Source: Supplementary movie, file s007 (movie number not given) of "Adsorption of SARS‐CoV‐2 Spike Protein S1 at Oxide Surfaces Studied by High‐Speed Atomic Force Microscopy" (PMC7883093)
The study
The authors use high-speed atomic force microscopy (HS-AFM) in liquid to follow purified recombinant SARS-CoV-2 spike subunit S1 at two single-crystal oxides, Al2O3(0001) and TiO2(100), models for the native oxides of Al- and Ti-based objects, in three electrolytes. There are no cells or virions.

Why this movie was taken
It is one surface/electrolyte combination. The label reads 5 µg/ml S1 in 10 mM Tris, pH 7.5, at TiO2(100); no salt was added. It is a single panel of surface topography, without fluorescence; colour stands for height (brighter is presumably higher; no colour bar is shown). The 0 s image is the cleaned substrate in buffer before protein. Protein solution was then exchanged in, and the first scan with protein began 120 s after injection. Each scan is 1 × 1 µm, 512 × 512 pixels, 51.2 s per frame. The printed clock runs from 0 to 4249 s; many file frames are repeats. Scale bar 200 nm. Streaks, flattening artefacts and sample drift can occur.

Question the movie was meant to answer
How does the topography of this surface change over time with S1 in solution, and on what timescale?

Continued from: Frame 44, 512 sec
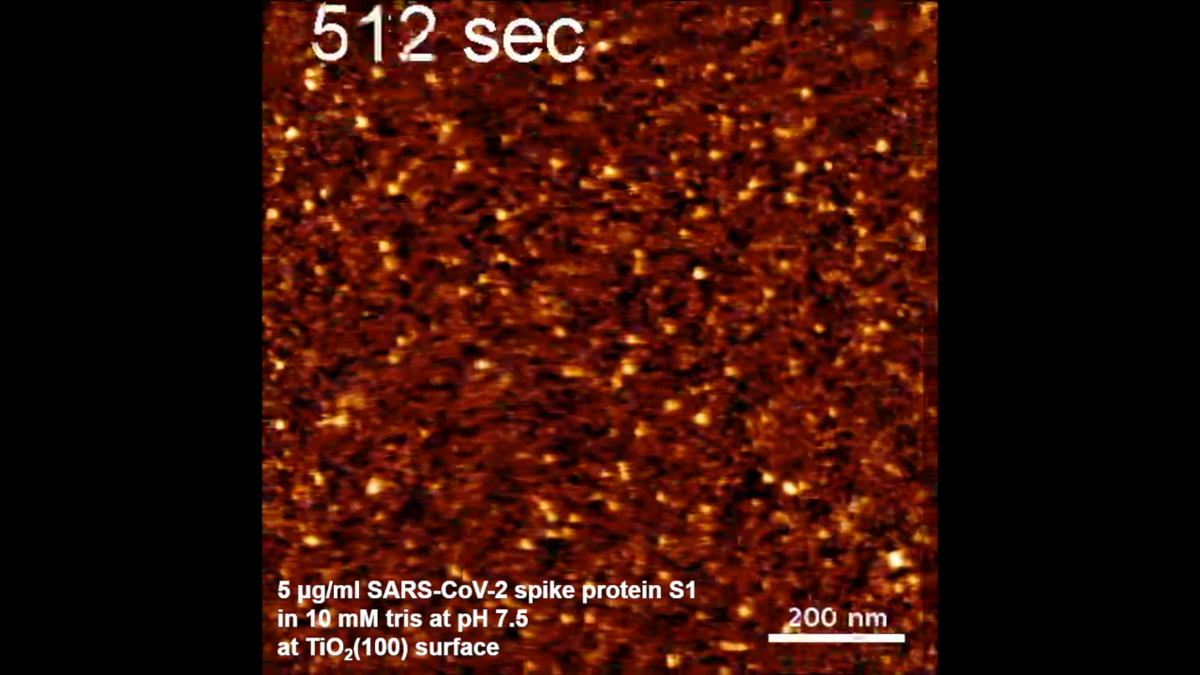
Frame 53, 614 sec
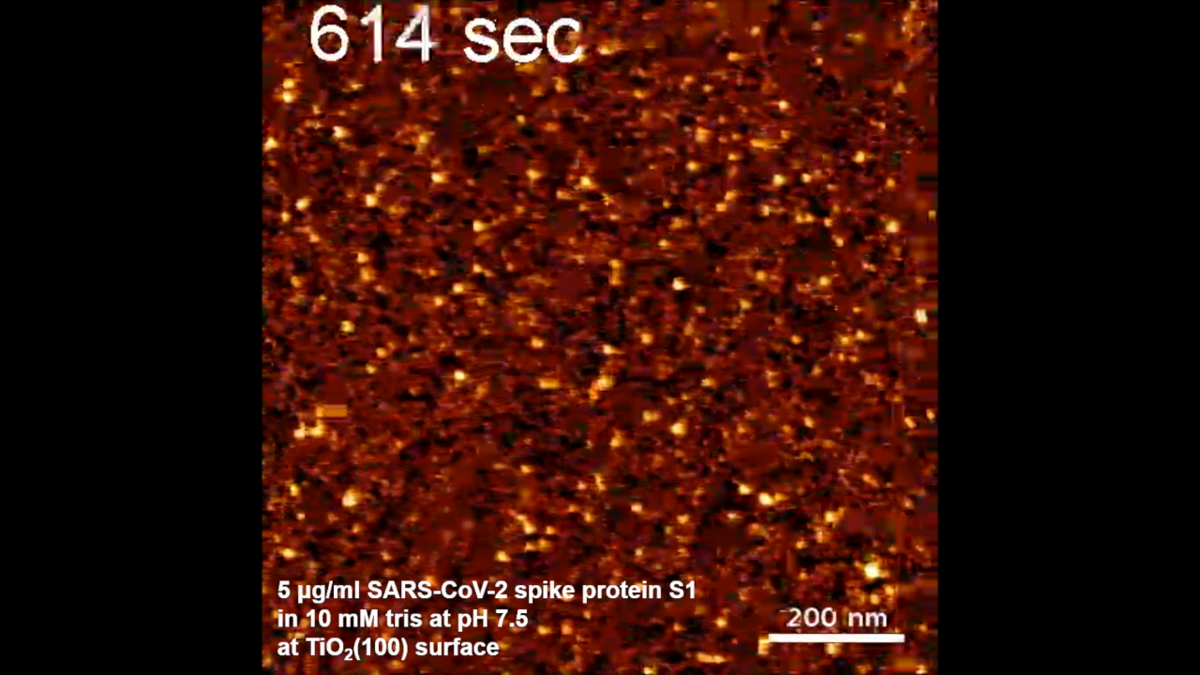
S1 is still anchored, but at one site protein has probably just been added. Once the roughly 18 nm of sample drift per scan is allowed for, a compact grain stands where there was a small low gap before. It appeared in the first of the two new scans and remains in the second, so a passing tip glitch is unlikely. An S1 molecule or small cluster may have landed from solution, or moved there from nearby. Either way, at least some of the remaining gaps can still hold protein.

Elsewhere the tall grains keep their neighbours, including the near-mid-field grain and the large one lower in the scan. The evening-out seen at 512 s has not reversed: deep gaps cover only about 7% of the scan now, a third of their share in the first protein scan. Continued filling of the gaps, or spreading of bound S1 into them, is the likely reason, although compression leaves some patches artificially smooth. Tall additions such as this one are thus the visible part of a slower change across the whole layer.

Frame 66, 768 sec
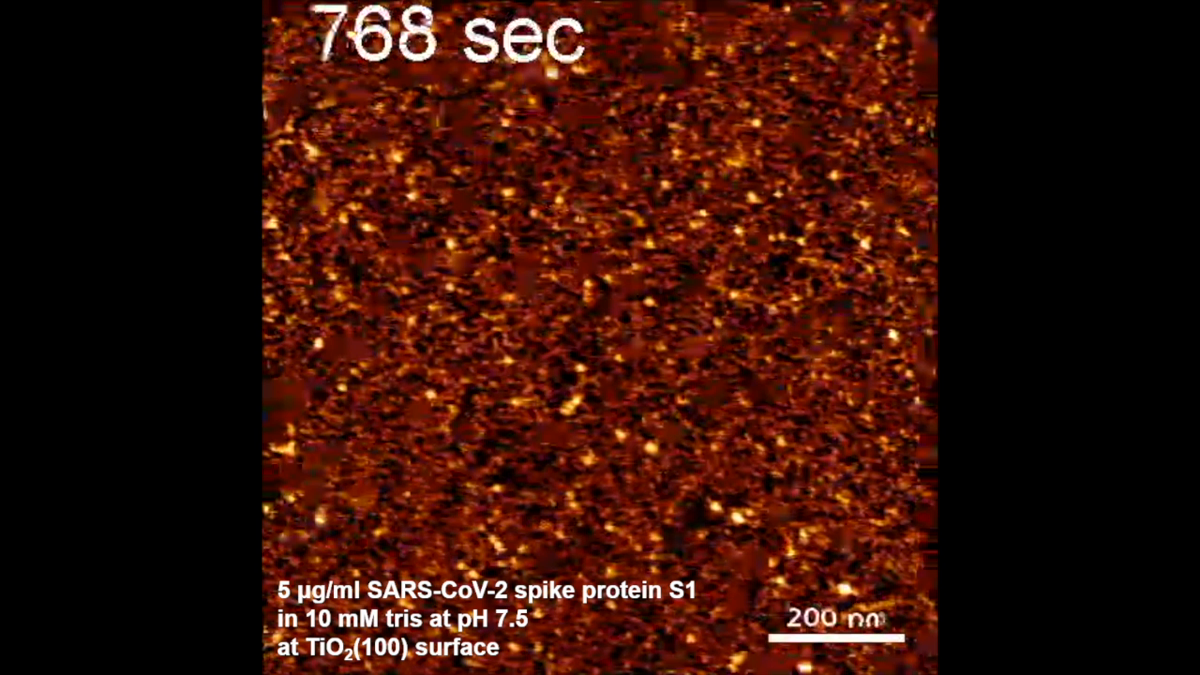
The tall S1 grains have stayed anchored through three more scans, now about 13 minutes into the record. With roughly 17 nm of sample drift per scan allowed for, the large grain lower in the scan, the close pair above it and the near-mid-field grain keep almost exactly the same spacing.

Between them, the adsorbed layer shows a dense mesh of low grains and short joined strands. The mesh appears abruptly and field-wide in the first new scan and grains look narrower from then on, so a sharper tip or sharper video detail explains it better than sudden new binding. Beneath that change the broader gaps have gone on shrinking, which fits gradual gain of low protein or spreading. A slant of the strands in the middle scan is gone in the last, so it is not lasting alignment of S1.

One narrow low gap beside a tall grain stays open in all three scans, and a blurred cluster near mid-field now resolves as a slanted, elongated structure. Together, these fit a crowded layer that is still closing slowly rather than reorganising rapidly.

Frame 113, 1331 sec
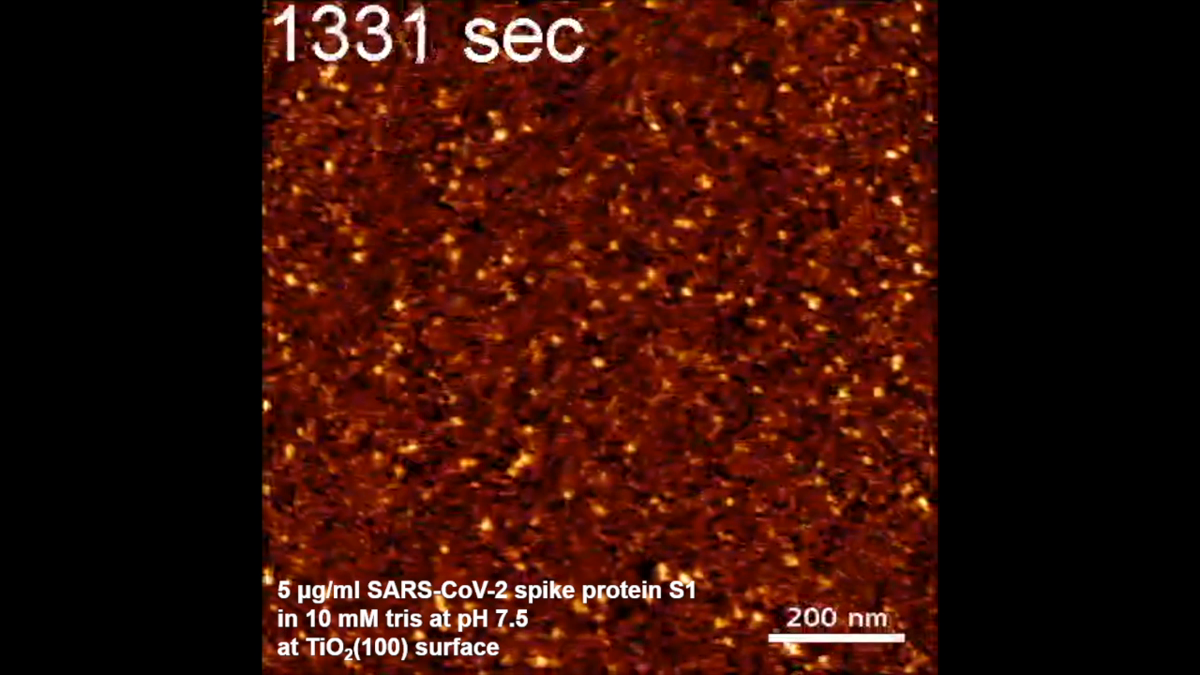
Most tall S1 grains have stayed bound for another nine minutes, while the layer around them has become markedly smoother. About 86% of the tallest grains of 768 s that remain in view can be found again, so detachment or sideways movement must be rare for this population. Sample drift has fallen to about 10 nm per scan. With it allowed for, scattered grains, close pairs and the slanted cluster near mid-field return with nearly the same spacing, and the cluster keeps its angle. Several contacts per structure probably hold it, so it would leave only if they all let go at once.

Lower in the scan, a compact grain appeared between the 1178 and 1229 s scans where only faint relief was visible before, and has lasted since. S1 probably landed or reoriented there.

Deep gaps have shrunk from about 8% to 3–5% of the area, continuing the decline seen since the first protein scan, now more slowly. The loss is gradual and grains have not broadened, so it probably reflects the film closing as S1 fills its gaps or spreads. Uncalibrated height leaves these two possibilities open.

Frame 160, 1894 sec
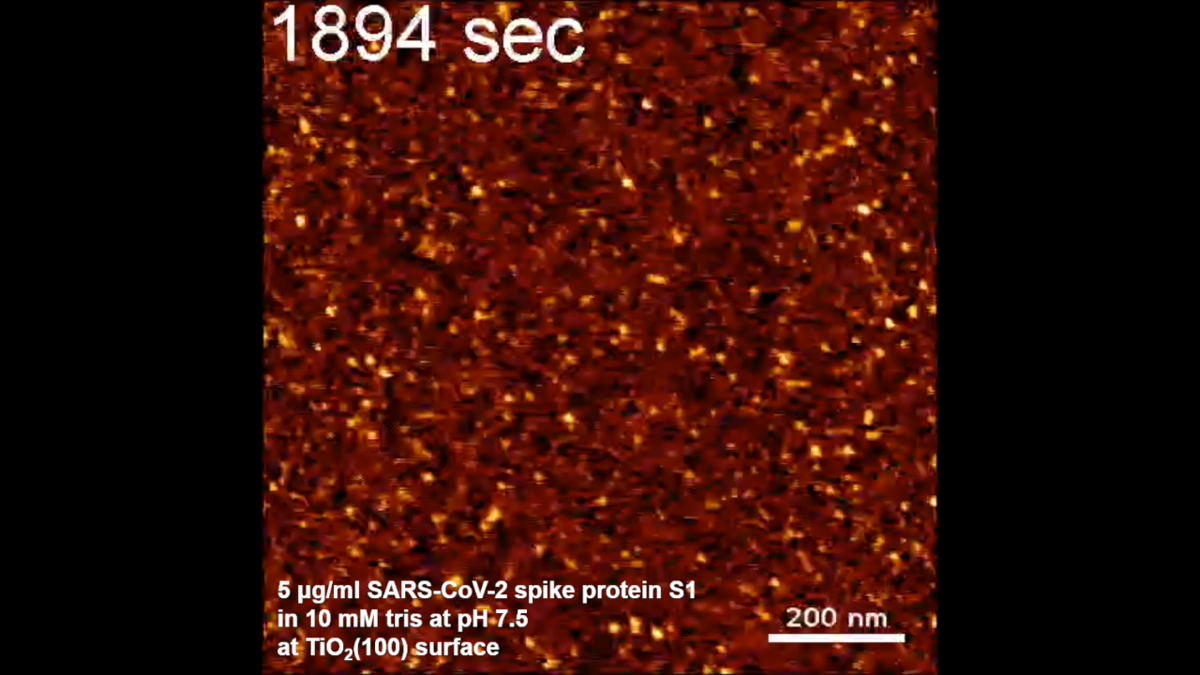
The tall S1 grains are still anchored after eleven more scans, but protein has been added or rearranged at three sites. With about 8–10 nm of sample drift per scan allowed for, grains across the field return with their neighbours, though some differ in height.

The clearest addition is a tall, compact grain that appeared between the 1638 and 1689 s scans where the layer had been flat. It has stayed for every scan since, so S1, perhaps as a small aggregate, probably landed there. Near the edge of the scan, a loose group of grains had become a slanted strand, roughly 80 nm long, by 1484 s. It is still recognisable now, although fainter. S1 may have bridged existing grains, or neighbouring molecules may have reoriented.

The slanted cluster carried a longer tail from 1484 to 1843 s, which has now largely faded while its base remains. Its outer protein is probably held more weakly and could have detached, flattened or been displaced by the tip. The video refreshes its picture about every 200 s, and both ends of this interval fall on a refresh, so the tail's timing is loose.

The gaps have closed only a little further, so the layer is approaching a steady state with slow local additions.

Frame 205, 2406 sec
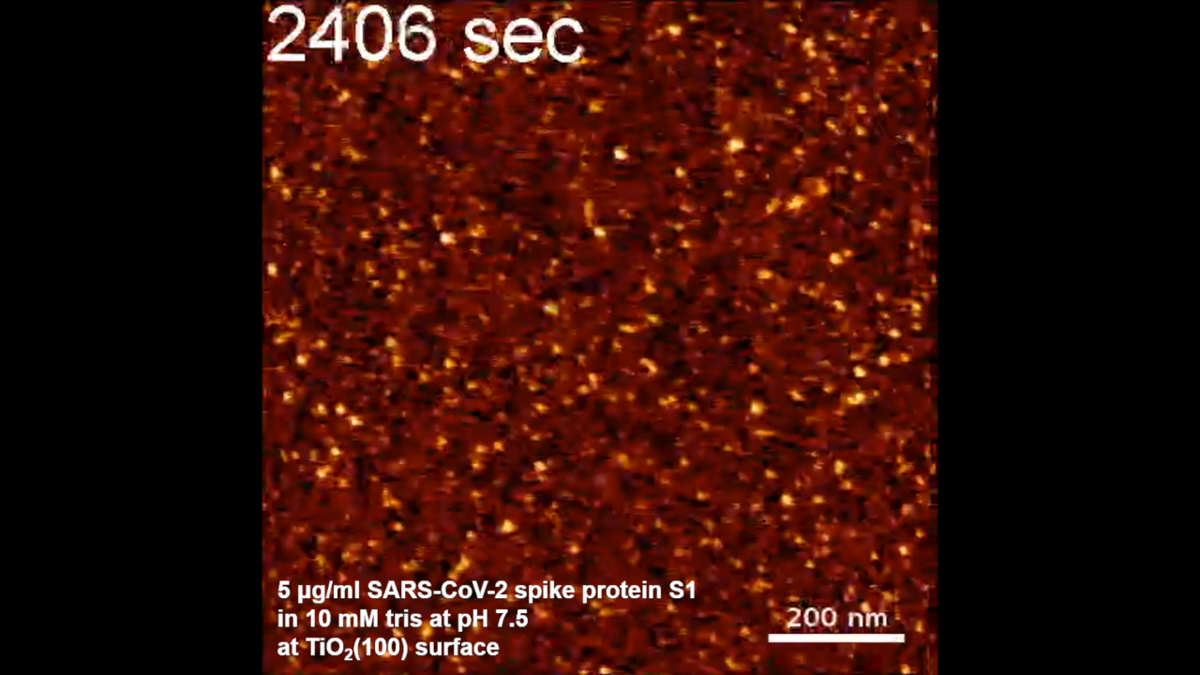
S1 has probably gained one new, lasting deposit. A tall grain appeared between the 1945 and 2048 s scans, away from the edge, where only low relief had been. It has kept its place relative to its neighbours through every scan since, about six minutes, so a tracking slip is unlikely. It may be a small aggregate landing from solution, or S1 stacked on bound protein, so the layer still accepts tall deposits although its gaps have almost stopped shrinking, at about 2–3% of the scan.

With about 8 nm of drift per scan allowed for, most other tall grains stay anchored. The oblique strand also survives, but one end has thickened into a broader patch since 2304 s. Near mid-field, a thin tail leading to a tall grain had become a short, thicker grain by 2150 s and remains thick. Protein at these sites may have added or reoriented while neighbouring contacts held, though the tip may have pushed loose parts. Both shape changes coincide with a periodic refresh of the video picture, so they are weaker evidence than the new grain. Overall the layer is near a plateau with slow local additions rather than a frozen film.

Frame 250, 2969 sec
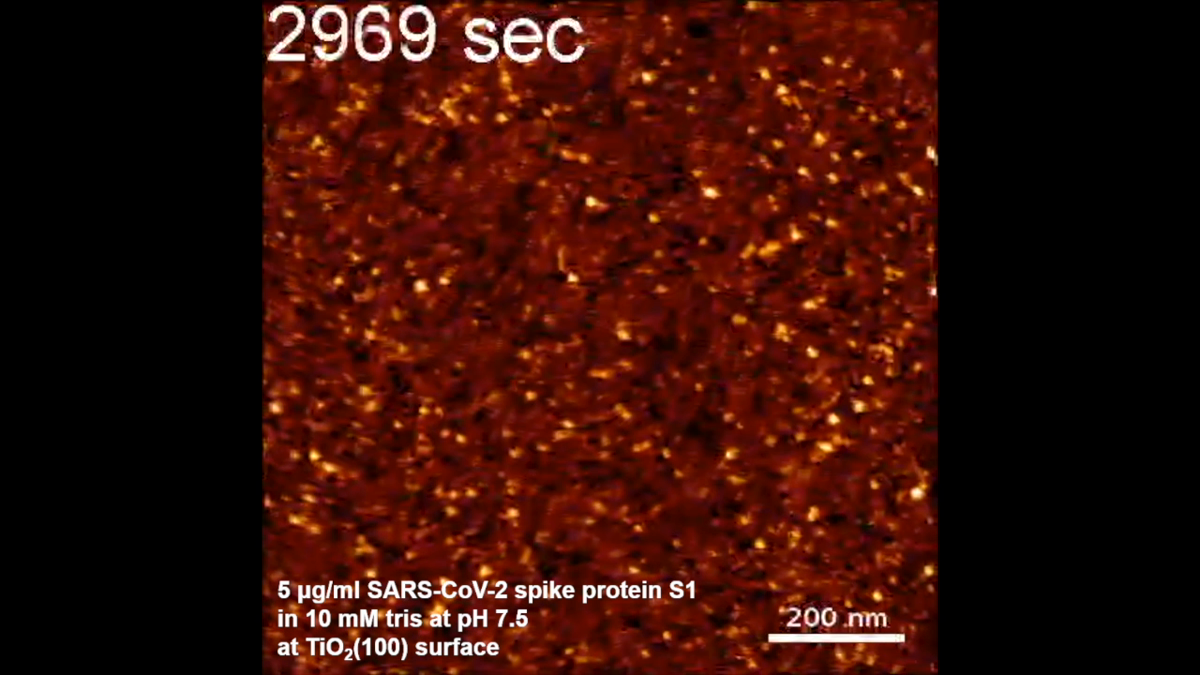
S1 has probably formed two more small deposits. A broad, irregular cluster appears between the 2662 and 2713 s scans where only faint relief had been, beside a grain that kept its place. One scan later, a compact grain appears at a second site, near the upper end of the scan. Both stay through the current scan, about four minutes, so passing tip glitches are unlikely. The cluster's first outline is ragged and streaked, then somewhat more compact, as if loosely attached protein were settling, though its source (solution, neighbouring S1 or tip-moved material) is unknown.

With about 7 nm of drift per scan allowed for, most tall grains remain anchored. The oblique strand survives as well, but the broad patch at its end is now a compact grain, so protein there probably reoriented or lost loose parts. The thickened tail near mid-field is thin again, so that earlier change was reversible or a tip effect rather than a lasting gain.

Deep gaps stay at about 2–3% of the scan, so the film has stopped levelling. Strong additions outnumber strong losses, which favours a closed, crowded layer that still collects an occasional tall deposit.

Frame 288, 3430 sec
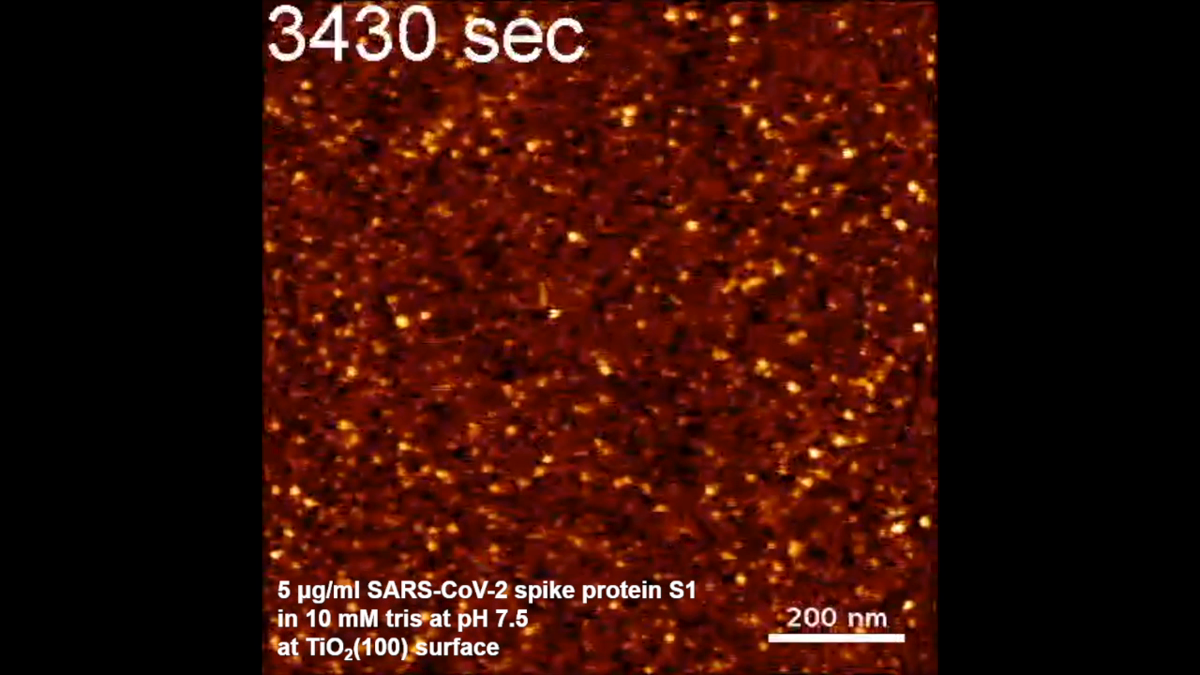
The S1 layer is still mostly anchored, with rearrangement in a few structures and no reliable gain in coverage. With about 6 nm of drift per scan allowed for, close pairs, the row of grains lower in the scan and the broad grain below it all return with their spacing.

The clearest change is an elongated cluster upslope of that row. Compact at first, it has become a slanted strand by 3328 s and remains one now, while its neighbouring grain keeps its place. S1 at its edge probably reoriented or joined, since the strand lies oblique to the scan lines. Elsewhere, a short oblong pair has shrunk to a low spot, so its upper protein may have left or flattened.

The thin tail near mid-field persists across the scan lines, which argues for real protein rather than a streak. The tall grain at its base looks split by scan-line streaks now, perhaps a loosened part dragged by the tip. Contrast dulled field-wide near 3123 s and recovered, so that was imaging. Losses and rearrangements alongside earlier additions fit a plateau with slow local remodelling.

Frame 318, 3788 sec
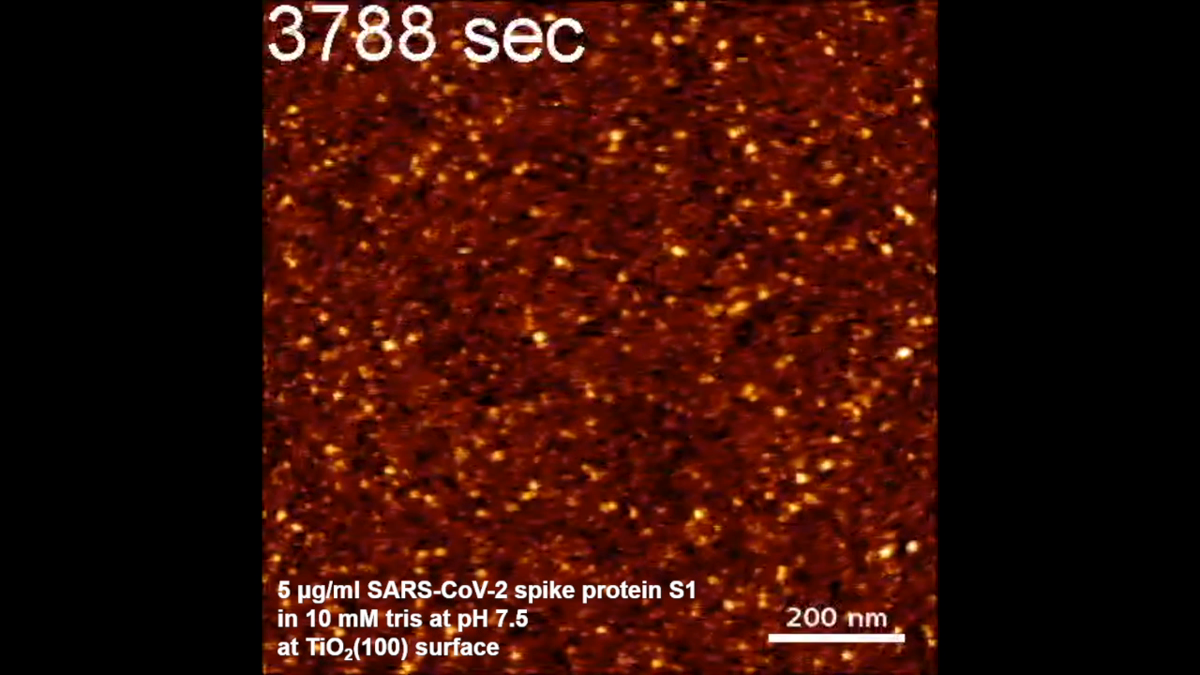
The S1 layer stays anchored for another six minutes while loosely held parts of a few structures keep shifting. With about 6 nm of drift per scan allowed for, the near-mid-field grains, close pairs and the row lower in the scan return with their spacing, and about nine in ten of the tallest grains are found again.

A neighbouring pair near the edge of the scan has changed shape. One member, nearly round before, has looked slanted and elongated since about 3532 s. The other carried a narrow tail from 3532 to 3686 s and is compact again now, so protein at its margin may have reoriented, flattened or left while its base stayed bound. That tail came and went with two successive refreshes of the video picture, so its four scans are not independent sightings and it may be partly a coding effect. The tip may also have helped.

The slanted strand survives but lost its faint side branch early on. The tall mid-field grain, split by streaks at 3430 s, is whole again from the next scan, which favours a brief tip effect or a loose part over lasting breakage.

The finer grain texture now is field-wide, so probably imaging. The gaps are no smaller than before, and the plateau reading holds.

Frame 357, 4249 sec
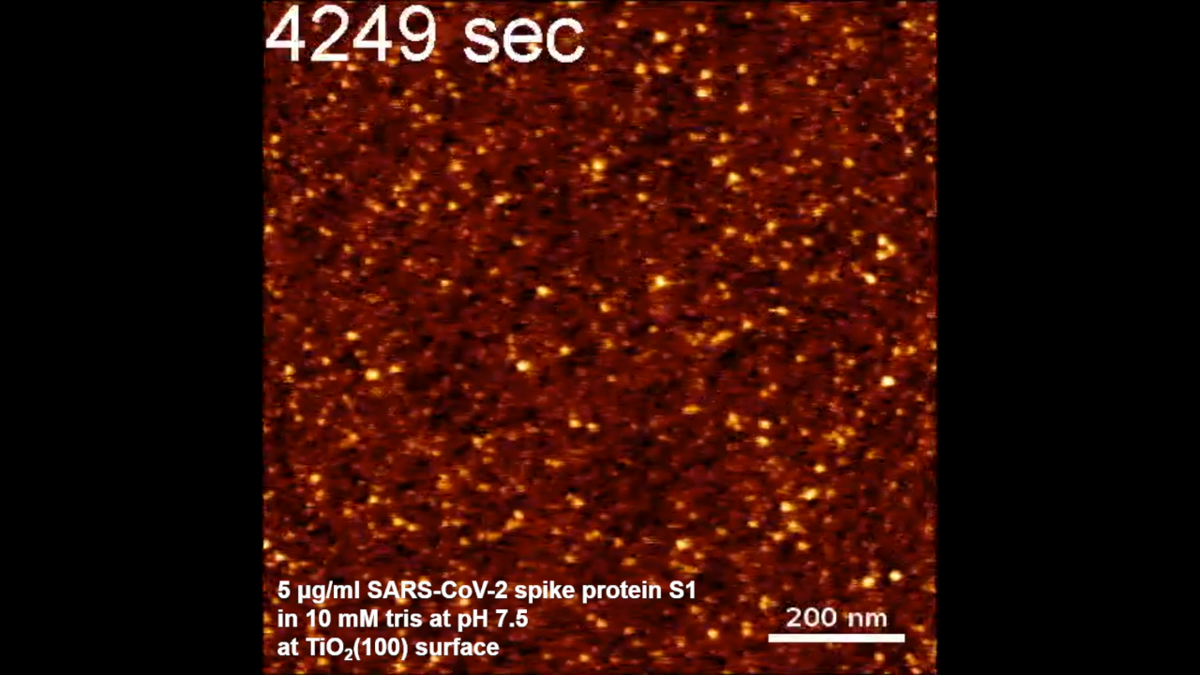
The S1 layer ends the record still anchored, with one more lasting rearrangement and one new deposit. Near the edge of the scan, a slanted grain has widened by 3840 s and become a hooked cluster by 3942 s. It keeps that shape through the current scan, about five minutes later, while its compact neighbour stays put. An S1 molecule probably landed beside the grain, or a bound one reoriented; its long persistence makes a tracking slip unlikely, though the tip may have helped. Elsewhere a compact grain appeared between the 3994 and 4045 s scans on previously flat layer and has stayed, probably newly bound S1.

With about 5–6 nm of drift per scan allowed for, most tall grains keep their neighbours. The slanted strand survives in a more broken form, and the thin mid-field tail has become faint and beaded but is still attached to its base grain.

Overall, S1 covered the oxide before the first protein scan, then the deep gaps closed from about 23% to 3% of the area, half of that within roughly six minutes and nearly all by about 2000 s. Since then the gaps have held steady while tall grains became about a quarter more numerous. Filling and spreading cannot be told apart here, and this movie alone cannot identify the binding force.

